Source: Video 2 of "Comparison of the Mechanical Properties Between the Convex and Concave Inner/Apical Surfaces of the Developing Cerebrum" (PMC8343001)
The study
The authors compare mechanical properties of the inner (apical, ventricle-facing) surface in two neighbouring regions of the embryonic mouse cerebral wall, the pallium and the ganglionic eminence (GE), using atomic force microscopy, laser ablation, drugs and slices.

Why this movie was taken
Slicing can let tissue release stresses stored in vivo, so a fresh slice is a further mechanical test. A cerebral wall slice from an embryonic day 12 mouse, containing both regions, was placed in DMEM/F12 medium and filmed with a 4× objective. No drug or fluorescent marker is mentioned; the greyscale picture looks like transmitted light. Single panel: GE is labelled on the left, pallium on the right; a white line separates the two labels, and arrows point to the apical surface on the lower side. These overlays sit at the same place in the first and last frames. Images every 30 s; the clock at bottom right runs from 00 to 60 (minutes). Scale bar 100 µm.

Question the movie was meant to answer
Does the shape of the slice, and the length of its apical surface, change after cutting, and how do the two regions compare?

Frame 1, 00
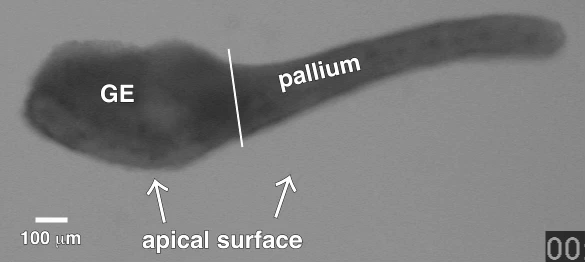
The embryonic cerebral wall at day 12 is a pseudostratified neuroepithelium. From other work, its progenitors are elongated cells whose apical endfeet are joined by adherens junctions and an actomyosin belt into a continuous sheet facing the ventricle. That sheet can contract, while the crowded cell bodies behind it, whose nuclei shuttle between apical and basal positions as cells cycle, can push back. In the intact brain, neighbouring tissue and ventricular fluid also constrain the wall. Cutting a slice removes much of that restraint, so any bending or change in apical length afterwards would reveal stored stress, perhaps added to by continuing contraction.

At the start, the two regions still form one continuous wall with contrasting shapes. The GE is a thick mass, nearly 400 µm deep, with its apical surface bulging convexly into what was ventricular space. The pallium tapers from it into a slim strip, roughly 120–150 µm thick over most of its length, that ends freely where it was cut. Its apical face is only gently concave and the strip is still extended, leaving it room to bend either way. This frame alone cannot show tension, and some relaxation may have occurred before filming began. At this magnification, individual endfeet and junctions are not resolved.

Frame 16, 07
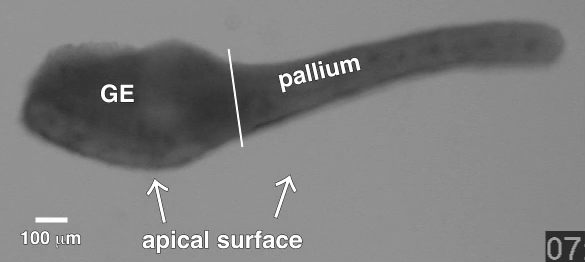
The pallium has begun to curl toward its ventricular side. Its free end moves apically by roughly 20–25 µm while the stretch beside the GE barely moves, so the wall is bending along its length rather than drifting as a whole. There is little net movement for about the first four minutes, and most of the displacement comes after that, still gathering pace at minute 7.

That timing argues against a purely elastic recoil, which should be fastest at the start, although any instant recoil could have preceded filming. More likely the apical actomyosin belt is pulling the endfeet together against a viscous, crowded wall, with basal expansion possibly helping. Release from weak sticking to the dish could also explain the delay. The pallium's apical length has not shortened clearly enough to separate these.

The GE keeps its thick, convex form. Its far end shifts apically by only 10–15 µm, which could be slight rotation of the slice rather than deformation.

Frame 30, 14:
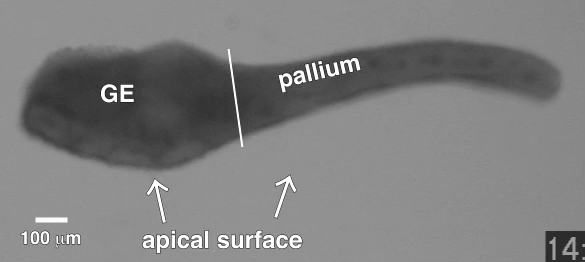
The pallium is now actively curling toward the ventricular side, and the curl is accelerating. Its free end swings about 130–140 µm apically, against about 20 µm before, as its pace climbs from roughly 11 to 27 µm per minute. The end of the wall turns by about 18°. Curvature builds most strongly across the distal half, where the nearly straight apical face becomes concave, while the stretch beside the GE stays almost still.

The wall keeps roughly the same thickness as it bends. The apical path shortens by 25–30 µm and the basal path lengthens by 15–20 µm, only a few percent of the pallium's length. Many endfeet each narrowing slightly could produce that, though basal expansion would bend it the same way. In other slices of embryonic mouse cerebral wall, blocking myosin or Rho kinase prevents this apical curling (PMC5122735), so apical actomyosin is the likeliest driver here. The acceleration argues against simple relaxation of stored stress, which should be fastest at the start, unless gradual release from the dish is still freeing the slice.

The GE's apical surface stays convex with little further displacement. Its thickness may resist bending, or its apical tension may be lower; shape alone cannot tell.

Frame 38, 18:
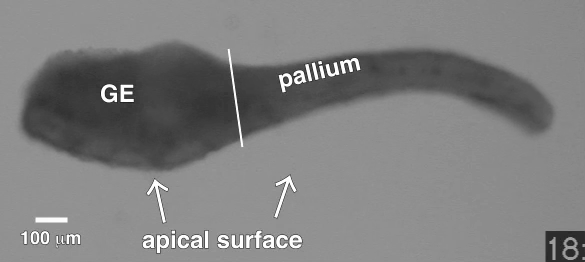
The pallium keeps curling toward its ventricular side, and its free end swings another 120 µm or so in about four minutes. That is nearly as far as in the previous seven, at about 30 µm per minute with no slowing. The curvature now reaches further back along the wall: the crest of the arch shifts toward the GE and dips apically by roughly 25 µm, while the stretch beside the GE hardly moves.

A wall bending along much of its length suggests that a distributed apical–basal imbalance drives the curl, not recoil at the cut end alone. Sustained shortening of the endfoot sheet by actomyosin is probable, although slow viscoelastic relaxation or basal expansion could still contribute. The distal apical margin darkens, perhaps from endfoot crowding, but tilt of the slice could look the same.

The GE's apical surface stays convex and nearly still, so the two regions' responses diverge further.

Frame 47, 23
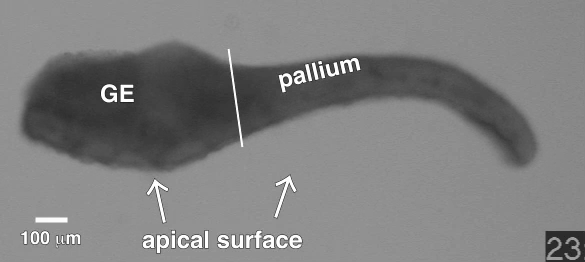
The pallium keeps curling, slightly faster: its free end travels roughly 135 µm in four and a half minutes, near 30 µm per minute and rising, now swinging back toward the GE as well as apically. The distal wall turns by another 20° or so, and the apical side falls behind the basal side by about 40 µm more, partly because the apical path shortens and partly because the basal path lengthens. The arch's broad crest also moves closer to the GE, as more of the proximal wall joins the bend.

This steady progress fits endfeet continuing to draw together through actomyosin tension against viscous resistance, but slow relaxation or basal expansion remains possible.

Near the free end, the dark apical margin sharpens into a slightly kinked line with a paler, blurred fringe of tissue outside it. That favours an oblique view of a twisting slice, or a shallow apical fold, over the endfoot crowding I suggested earlier, and makes apical length harder to measure there.

The GE stays convex but is not inert. The apical margin at its far end has crept apically by almost 30 µm since filming began, and the smooth arc has become two flatter faces meeting at a blunt corner. This could be slight rotation of the slice, pull from the curling pallium or weak deformation of the GE's own sheet.

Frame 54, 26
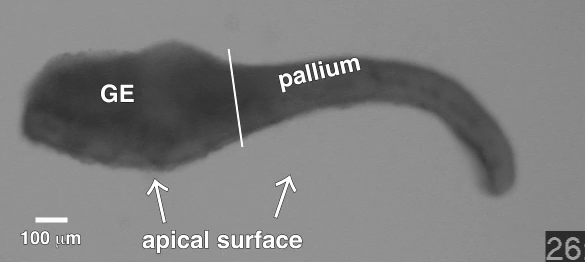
The pallium's curl reaches its fastest pace so far: its free end swings about 130 µm apically and back toward the GE in roughly three and a half minutes, near 35–38 µm per minute, in even steps. The distal wall turns by nearly 20° at nearly constant thickness, and the apical side loses another 35–50 µm or so relative to the basal side. The bend sharpens mainly in the distal half, while the crest of the arch edges toward the GE.

A passive strip releasing stored stress should slow as it nears its resting shape. More than twenty minutes of curling that speeds up rather than slows therefore favours active actomyosin shortening of the endfoot sheet, although slow viscoelastic release or basal swelling remains possible.

The dark apical line and its paler fringe travel with the tip and persist, as expected if part of the apical surface is seen obliquely on a slightly twisted wall.

The GE stays convex and shows no measurable change over these minutes.

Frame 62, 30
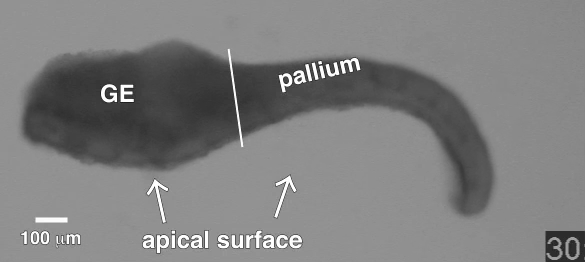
The pallium is still curling, and its free end now points almost perpendicular to the stretch beside the GE. It swings another 120 µm or so apically and back toward the GE at about 30 µm per minute, a little below the previous pace. The distal wall still turns by about 19°, close to 5° per minute, at unchanged thickness, and the endfoot side loses roughly another 40–50 µm relative to the basal side. Bending remains strongest in the distal half, while the crest of the arch holds its height.

Because the rate of turning has not fallen, the imbalance driving the curl has not clearly run down. That fits sustained actomyosin contraction but does not exclude slow viscoelastic release or basal expansion.

At the tip, the dark apical line lengthens and the paler fringe widens into a small lip. The apical sheet may also be contracting across the slice's thickness, cupping or twisting the wall, though tilt alone could give this view.

The GE keeps its convex apical surface, with no measurable change in this interval.

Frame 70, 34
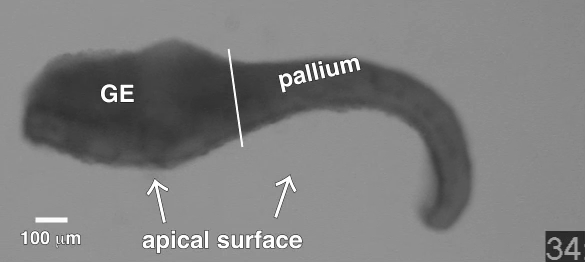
The pallium's free end now curls back under its own arch, pointing toward the GE instead of straight away from the wall. It travels about 120 µm in roughly four minutes, near 30 µm per minute and evenly paced. The distal wall turns by about 20° without obvious thickening, and the apical side loses another 50 µm or so relative to the basal side. The basal margin forms a faint shoulder where the arch turns down, while the stretch beside the GE barely moves, so bending remains strongest distally.

By now the basal path has lengthened by about a tenth while the apical path has shortened by about a sixth, so both faces contribute to the bend. Continued actomyosin tension in the endfoot sheet is still the likeliest driver, with the basal side stretched as the wall bends around it, but basal expansion or slow relaxation cannot be excluded.

The pale apical lip extends further along the distal wall beside the dark line, which fits increasing twist or cupping. The curl is therefore probably not confined to the image plane, and my length estimates are rough there. Under the arch, the apical margin looks faintly uneven.

The GE stays convex and does not measurably change in this interval.

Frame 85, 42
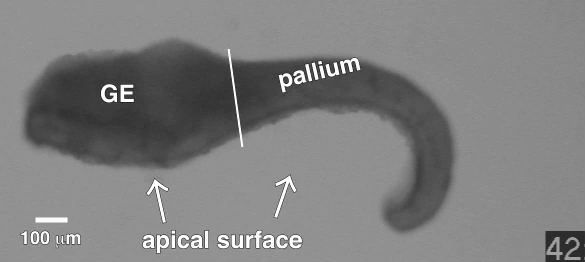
The pallium's curl slows abruptly and then holds a lower pace. The free end needs about seven and a half minutes to cover roughly 140 µm, dropping from nearly 30 to about 16 µm per minute within the first three or four minutes, then staying near 15. The wall still coils in the same direction: its tip hooks further toward the GE and turns by about 27° at similar thickness, so the apical side loses a further 60 µm or so relative to the basal side. The turning itself also slows, from about 5° to 3° per minute, so this is not only the tip coming closer to the centre of the bend.

The resistance of crowded cell bodies and the compressed inner side of the bend probably now takes up more of the apical tension. Fading contraction or stored stress running out would slow it too, so the change of pace does not identify the driver.

The apical margin looks more ragged, both around the inner bend and along the proximal pallium, perhaps from wrinkling or cells bulging out, which is unresolved here. The pale lip persists along the tip, consistent with cupping or twist. The GE remains convex and nearly still.

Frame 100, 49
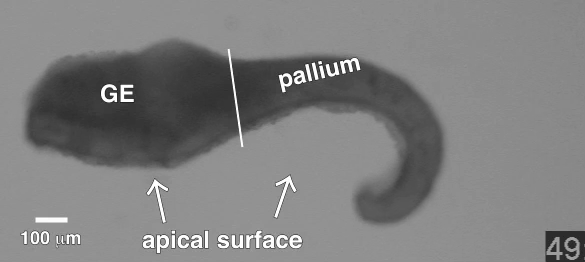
The pallium keeps coiling at the lower pace, with no further slowing. Its free end travels roughly 120 µm in seven and a half minutes, an even 15–16 µm per minute, a little over 40% of its peak speed, while the distal wall turns by about 26°, near 3.5° per minute. The tip now moves mainly toward the GE and slightly back toward the pallium's own apical face, so the hook is closing. The outer bend follows inward by about 30 µm, with little obvious thickening.

The driving imbalance therefore still exceeds the resistance. Probably the endfoot sheet still pulls, but each further bit of curl must compress the inner side of an already tight bend. A long viscoelastic tail is less easy to square with so constant a rate, though not excluded.

Around the inner bend, a pale, bumpy strip beyond the dark apical line becomes more distinct. Apical tissue may be buckling or bulging as its surface shortens, or twist may be exposing more of it; individual cells are not resolved. The GE remains convex; its free end draws in by only about 5 µm.

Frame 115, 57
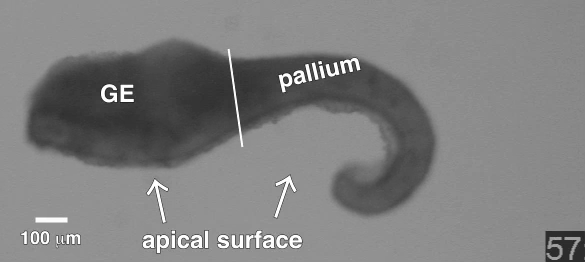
The pallium is still closing its hook after nearly an hour, and the wall is turning as fast as before: about 28° in seven and a half minutes, or 3.7° per minute. Its free end moves about 110 µm, mainly toward the GE and back toward its own apical face, easing from roughly 15 to 12 µm per minute only near the end. As the hook tightens, the tip lies closer to the centre of the bend, so the same turning carries it less far. The outer bend follows inward by another 25–30 µm with no clear thickening.

Endfoot tension probably still exceeds resistance, and the steady turning gives no sign that the imbalance is nearly spent. Contraction and slow release of stored stress could both continue like this; only blocking myosin in this preparation could separate them.

A pale, blurred veil fills more of the hook's hollow, consistent with apical surface facing partly out of the focal plane as the wall cups or twists. The bumpy strip along the apical margin also coarsens. The GE stays convex and draws in by only a few micrometres at its free end, so it shows no comparable bending, though its thickness could mask apical tension.

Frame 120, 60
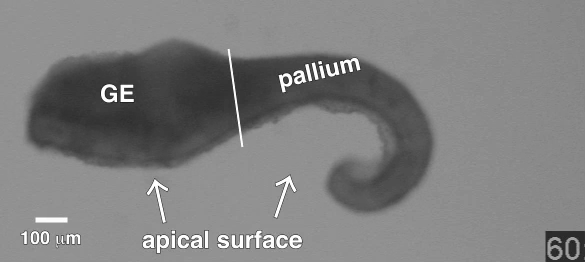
The pallium is still closing its hook when the movie ends, so the wall has not reached a resting shape after an hour. Its free end moves about 30 µm toward the GE and its own arch in two and a half minutes, roughly 11 µm per minute, and the wall still turns by about 8°, near 3° per minute. The outer bend follows by about 5 µm, and the bumpy apical margin and blurred veil barely change.

The small increments have added up: the distal wall has turned by about 200° and doubles back on itself. Its apical path is now some 430–530 µm shorter than its basal path, although the two were almost equal at the start. The apical path has lost a quarter to a third of its length while the basal path has gained nearly a fifth, so apical shortening is real but basal stretch or expansion supplies much of the difference. Endfoot actomyosin probably pulls the sheet in, with stored stress or basal expansion possibly contributing.

The GE remains convex. Over the hour its far end has sagged apically by several tens of micrometres and its apical outline has flattened, but its apical length has barely changed. Slicing thus reveals a strong apical–basal imbalance in the pallium and no comparable bending in the GE, though the GE's bulk could hide apical tension.

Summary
The embryonic cerebral wall is an epithelium whose apical endfeet form a joined sheet, known from other work to carry actomyosin tension opposed by crowded cell bodies. When slicing frees the wall, imbalance between its two faces can bend it. Here the pallium hardly moved for about four minutes, then curled toward its ventricular side with rising speed. By minute 18 its distal half had become concave. Its free end moved at roughly 30 µm per minute from about minute 16 to 35, peaking near 37 around minute 25. It then dropped within a few minutes to about 15 µm per minute, easing to about 11 by minute 60. The wall's turning fell from about 5° to 3–4° per minute and then held, so it was still curling when the movie ended, after about 200° in all. Its thickness stayed nearly constant. Sustained endfoot contraction probably drove the curl: in other mouse cerebral slices, blocking myosin or Rho kinase prevents it (PMC5122735). Blocking myosin also turns concave walls convex, suggesting that the space behind the endfeet is compressed (PMC5931692). Slow release of stored stress or basal expansion could contribute here.

The GE stayed thick and convex. Mainly in the first 25 minutes, its far end shifted apically by several tens of micrometres and its smooth apical arc became flatter faces meeting at a blunt corner, through deformation or rotation.

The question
The movie clearly shows a regional difference in shape change. Between 00 and 60, the pallium goes from an open strip to a hook (18, 30 and 42 show the progression), while the GE remains convex. Apical length is answered partly. The pallium's apical path falls from about 980 to 650 µm along the outermost margin, or to about 735 µm if the pale fringe is left out: a quarter to a third. The GE's changes by only about 2%, within error. The pallium's basal path lengthens by nearly a fifth, so the mid-wall shortens little. Twist and the blurred apical fringe make the late lengths uncertain. One slice without inhibitors cannot identify the force, and GE stability does not prove low tension, because its bulk resists bending; in the study's laser-ablation movie, the cut apical junction opens in the GE as well as in the pallium.

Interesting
First, the curl starts late and peaks about 25 minutes into filming. This could mean contraction builds after cutting, or the slice slowly frees itself from the dish. I am confident of the timing, not the cause. Filming immediately after cutting on a non-stick surface, and adding blebbistatin once the curl is under way, would test this.

Second, the pallium's apical margin becomes bumpy, faintly by 34 and clearly by 42, including outside the tightest bend, and coarsens to the end; a pale lip appears near the tip by 30. Shortening may buckle the endfoot sheet or squeeze cells outward; the lip could reflect contraction across the slice's thickness. The GE's apical outline also becomes slightly uneven, by about 23, so not all roughness follows from curling. My confidence is moderate for the roughness, low for the cause. Confocal imaging with membrane and ZO-1 labels would help.

Third, bending is graded: nearly absent in the stretch beside the GE and strongest in the distal half. Thickness, attachment to the GE or graded tension could explain this. The pattern is clear, the cause open. Isolating pallium segments, measuring their thickness and ablating their apical junctions would separate these.

